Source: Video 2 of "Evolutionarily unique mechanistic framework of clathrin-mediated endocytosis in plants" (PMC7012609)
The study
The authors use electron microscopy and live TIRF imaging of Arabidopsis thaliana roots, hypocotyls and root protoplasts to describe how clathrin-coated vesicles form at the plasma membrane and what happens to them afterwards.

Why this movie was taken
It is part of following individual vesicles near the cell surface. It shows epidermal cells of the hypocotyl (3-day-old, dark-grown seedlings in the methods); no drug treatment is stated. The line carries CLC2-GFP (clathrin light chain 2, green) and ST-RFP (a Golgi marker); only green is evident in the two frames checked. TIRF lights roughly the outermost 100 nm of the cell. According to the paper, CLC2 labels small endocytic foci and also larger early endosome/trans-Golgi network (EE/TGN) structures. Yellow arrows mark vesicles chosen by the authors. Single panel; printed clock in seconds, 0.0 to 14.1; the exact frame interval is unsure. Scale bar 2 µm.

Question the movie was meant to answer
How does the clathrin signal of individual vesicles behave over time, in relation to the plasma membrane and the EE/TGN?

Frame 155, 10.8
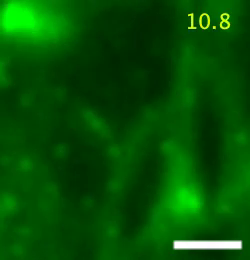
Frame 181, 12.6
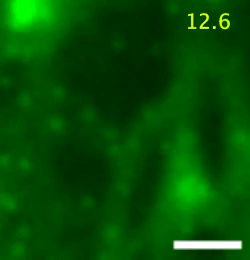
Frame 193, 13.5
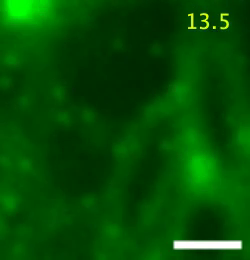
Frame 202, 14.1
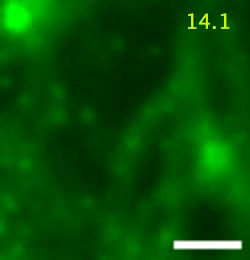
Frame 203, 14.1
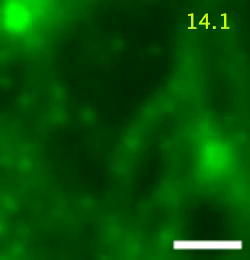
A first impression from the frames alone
A long-fixed clathrin focus seems to leave its site, travel about 1 µm, then stop and hold again with its clathrin on. Seen: a focus near-stationary for about 10 s shifts slightly around 10.8 s. A focus is displaced from that site by 12.3 s, is farther along at 12.6 s, and from about 12.9 s to the end a focus holds at the new place, roughly 1 µm away beside another small fixed focus. The notes treat the departure and the later lingering focus separately; the sampled positions allow a single body. Inference: a released coated vesicle could be moved and then tethered a second time near other coats, so 'stationary' would not always mean 'endocytic site'. Identity across the 0.3 s steps is not certain.

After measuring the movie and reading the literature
A clathrin spot moves, then lingers loosely
In one plant cell movie, one clathrin spot that had been still for over ten seconds was displaced, and a spot that is probably the same one then lingered, but did not sit still, almost one micrometre away for about a second until the movie ended.

The needed adaptor channel is missing, and the test for a firm second stop came out against it. What remains is one event in one movie: a long-fixed clathrin focus is displaced, and probably the same focus lingers loosely 0.9 µm away.

The movie holds 48 real images at 0.3 s. A small focus sits at one point in 36 of 36 images (0-10.5 s), wandering 20-25 nm. At 10.8 s it is displaced by about 0.2 µm while neighbours stay fixed. It hovers until 11.7 s, moves one way, reverses, and reaches a place 0.9 µm from its origin by 12.9 s. A spot stays in that neighbourhood for the last five images. Its clathrin signal never falls below its resting level. An automatic search found only this sequence.

Three results weaken the first reader's claim. The second stay is not tight: its spread is 2.80 px, against 0.46-0.95 px for 4 of 4 fixed neighbours and at most 1.73 px in any window of the original site. It lasts only 1.2 s before the movie ends. And a similar body appears nearby at 11.1 s and is gone at 11.4 s, as the focus brightens from 24 to 34, so a swap or merger is possible. Brightness cannot settle this: the body is brighter after departure, but 4 of 4 neighbours brightened too. Otherwise an unrelated arrival is unlikely, about 2-6% per step. I put one body at about 60%.

Nothing in this movie shows that the body is an endocytic vesicle. The best support is one author-chosen example, Figure 6-video 2: a TPLATE- and clathrin-positive focus jumps 1.09 µm, lingers 3 s, jumps 0.83 µm and lingers about 3 s, with clathrin on and TPLATE gone, before fading. It too keeps wandering. So the sequence was seen in 1 of 4 other movies; the rest were too slow, too crowded or unconvincing.

The source paper argues for delayed, sequential uncoating and notes vesicles that stay longer in the cytosol, without describing a second dwell. The nearest later paper quantified 258 lateral departure traces with TPLATE usually lost before clathrin. Movement followed by a pause is known for secretory cellulose-synthase vesicles.

The likeliest account is a departed coated vesicle moving and slowing near the surface with its coat on: a known kind of behaviour with a brief loose dwell. Its cause is untested. The caution that clathrin without adaptor may linger away from a pit is an inference from two examples; capture at a second site is not shown.

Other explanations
Two bodies (about 35-40%): the body at (41,163) replaces or merges with the loosened focus. For: its loss coincides with the 24 to 34 rise at 11.4 s. Against: the focus was already displaced at 10.8 s, before the newcomer was clearly detected; the rise is less than the sum (about 46). Brightness before and after does not decide, as neighbours brightened too.
Small mobile TGN fragment or secretory clathrin vesicle (about 20%, given one body). For: no adaptor or cargo marker; cellulose-synthase vesicles move erratically and then pause. Against: size and brightness like fixed foci.
Passive confinement in shifting thin cytoplasm, not tethering (preferred cause of slowing, untested). For: spread 2.80 px against 0.46-0.95 px for neighbours. The dark patch spreads over the old site after 12.3 s, but edge measurements were noisy and part of the darkening is loss of the focus.
Drift, bleaching or repeated frames: not the explanation (fixed neighbours, sustained signal, unique images).

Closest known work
Nearest: PMC8691179 (opened, passages): 258 departure traces from 14 hypocotyl cells show CLC2-bearing vesicles moving laterally after leaving the membrane, TPLATE lost first in the significant majority. Same: coat-on lateral departure in hypocotyl epidermis. Differs: no second dwell in the passages read. PMC7012609 (source, opened): coat retained after departure, and an unremarked travel-then-linger in Figure 6-video 2; differs in having a TPLATE channel. PMC8745698 (opened, passages): cellulose-synthase vesicles move erratically and then pause 60-90 s, attributed to tethering; secretory, not clathrin. Left as new: only a brief loose dwell of one departed clathrin focus (plus the authors' example), not described in what was read. The other search hits were seen only as titles and abstract openings.

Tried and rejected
Gaussian fits with sloping background hit their width bound and scattered; filtered centroids used instead. Automatic hop search on Figure 6-video 1: 3 candidates, 2 viewed and not convincing. DMSO versus LatB hop rates, 4.4% and 4.1%: crowded foci, no validated positive, so silent about actin. Dark-patch edge tracking too noisy. Intensity matching for identity: undecided because neighbours brightened too. My first description of the second stay as a hold was narrowed after the spread test.

